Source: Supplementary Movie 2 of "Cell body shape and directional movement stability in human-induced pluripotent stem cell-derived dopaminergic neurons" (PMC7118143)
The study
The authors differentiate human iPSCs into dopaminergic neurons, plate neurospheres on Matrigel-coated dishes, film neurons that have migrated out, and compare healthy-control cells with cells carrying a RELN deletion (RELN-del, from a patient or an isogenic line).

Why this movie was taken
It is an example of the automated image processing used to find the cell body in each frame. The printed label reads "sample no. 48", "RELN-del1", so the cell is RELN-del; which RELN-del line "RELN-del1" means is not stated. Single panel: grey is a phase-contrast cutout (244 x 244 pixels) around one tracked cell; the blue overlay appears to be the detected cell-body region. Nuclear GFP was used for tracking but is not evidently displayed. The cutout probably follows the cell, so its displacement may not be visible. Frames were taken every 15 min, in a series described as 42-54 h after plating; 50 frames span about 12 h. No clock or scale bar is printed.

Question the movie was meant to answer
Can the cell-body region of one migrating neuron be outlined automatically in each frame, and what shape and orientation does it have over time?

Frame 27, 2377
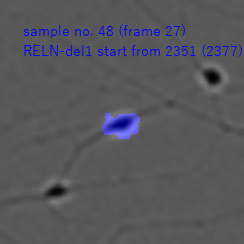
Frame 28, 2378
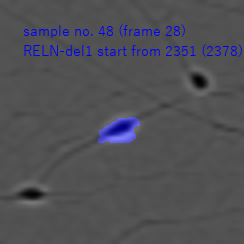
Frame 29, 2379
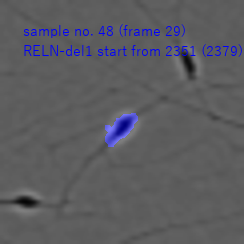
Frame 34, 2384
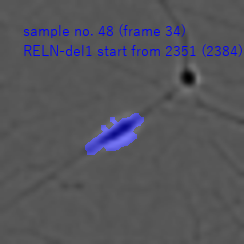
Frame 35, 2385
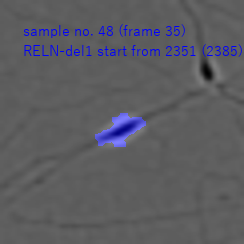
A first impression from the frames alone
The leading process realigns with a departing neighbour's neurite before the soma travels. Seen: as the neighbour moves away, the process first meets its trailing neurite at a sharp angle (frames 29-31), and the junction then opens to a near-straight line (33-34). The soma turns steeply, narrows and stretches with little advance relative to the network. Clear steps follow at frames 35-36. Inference: zippering or towing could store tension and set direction before translocation, so a neighbour would steer this cell through neurite-neurite adhesion. Contact is unproven in phase contrast, and growth along a shared path would look similar.

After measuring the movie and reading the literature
A passing neighbour may bend one neuron
In one event in one cell, a neuron's front process bends towards a departing neighbour and straightens again while the cell body tilts and tilts back, but contact and pulling are untested, and most of this cell's sharp turns (3 of 4) happened without a neighbour on that process.

Against the claim first. The direct tests (labelled membranes, fibre cutting, adhesion block, many tracks) cannot be run here. A proxy could: if neighbours steer this cell, its sharp turns should come with neighbours. Only 1 of 4 soma turns of 20 degrees or more falls at a neighbour's passage over the leading process, and large turns are not commoner near neighbours (1 of 14 steps against 3 of 34). The fibre also drops to background at the junction in frames 30 and 35.

What is seen in this one event is nevertheless ordered. A migrating neuron's soma tends to lie along its leading process. By frames 20-22 the process and the lower neighbour's fibre converge, and at 23-25 the neighbour's soma sits on the process line, earlier than the first reader dated the meeting. As the neighbour leaves, the process bends towards it (26-28), then ends on a kink at its trailing path (29-31). The kink opens from 108 degrees (30) to 165 and 169 (33, 34), beyond picking error, while the stub beyond it fades.

The soma axis jumps from 23 to 49-50 degrees, the movie's extreme, and returns to 29-34 by 32-34. It varies with the process in the same frame (r=0.83; 0.59 without frames 29-31), and the process does not measurably lead. The soma is compact when steep and elongated only while straightening (aspect ratio 2.3-2.5, then up to 4.6). Steps at 35-36 cannot be measured because registration fails.

A moving zipper or drag fits this event best, about 40%. Following a shared track without pulling has about 30%, and coincident wobble about 25%; the paper reports excess axis rotation in RELN-del cells. Adhesion, tension and cause are untested. That the neighbour sets direction is not supported: the axis soon returns to about its earlier range.

The only other movie, a healthy control, has no such crossing and so is no test. All six figures were opened; they show axis rotation, not neighbours. Supplementary figures were not available.

The nearest work opened is axon zippering in mouse explants, with moving vertices and growing angles. What remains new is one case involving a migrating human neuron's leading process and a turning soma. It is a suggestive example of a known kind, not evidence that neighbours steer these cells.

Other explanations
1. The process tip follows the shared fibre track (contact guidance) with no pulling. About 30%. For: both cells share a path from frames 20-22. Against: the whole shaft, not only the tip, swings and straightens in 26-34, though a shaft under its own tension could do that. 
2. Spontaneous axis wobble that coincides with the passage. About 25%, raised after the count. For: 3 of 4 large turns occur without a neighbour on the leading process; the paper reports excess rotation in RELN-del cells. Against: 49-50 deg is the movie extreme and matches the process kink. 
3. The upper neighbour pulls the rear. About 5% as main cause. For: it reaches the rear node by 33-35. Against: the turn at 29-31 comes before its closest approach, though its soma is within 91-98 px throughout. 
4. Segmentation artefact: rejected for the turn, which shows in the dark core too; partly possible for elongation, because the core can include the process base.

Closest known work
Nearest: PMC5478281 (opened at passages), mouse olfactory axon zippering: vertices advance or recede by adhesion-tension balance, angle grows in advance, and dragging an axon shifts the vertex. Same: moving vertex, opening angle. Differs and left as new: here one fibre is the leading process of a migrating human neuron and its soma turns along, n=1. 
PMC11790904 (opened at passages): leading-process extension or 20% stretch raises Ca transients and drives somal translocation. Differs: no neighbour. 
PMC6243072 (opened at passages): TH+ neurons migrate along axons and stay attached when these are misrouted. Differs: axon tract in embryos, no moving neighbour. 
PMC6052151 (opened at passages): same group's RELN-del wandering; no neighbour analysis in passages read. 
PMC6783273 (opened by keyword): only a reference-list hit. 
Abstract openings only: PMC8843091, PMC4699001, PMC7490296.

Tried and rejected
Neighbour-turn association over the movie: not found (1/14 near vs 3/34 far); one weak test, because the 90-px limit is arbitrary and fibres contact farther than somata. Process-leads-soma: raw lag curve peaks at 0 (0.83) with 0.76 at one frame, but frame differences give -0.01 at one frame; no lead, and endpoints were picked by hand. Ridge continuity: above the random-path null at 29, 31, 32, 33, 34, 36, 37, below at 30 and 35; cannot separate touching from nearby fibres. Background registration: failed here (NCC mostly 0.15-0.37), worked in the HC movie; no speeds claimed.

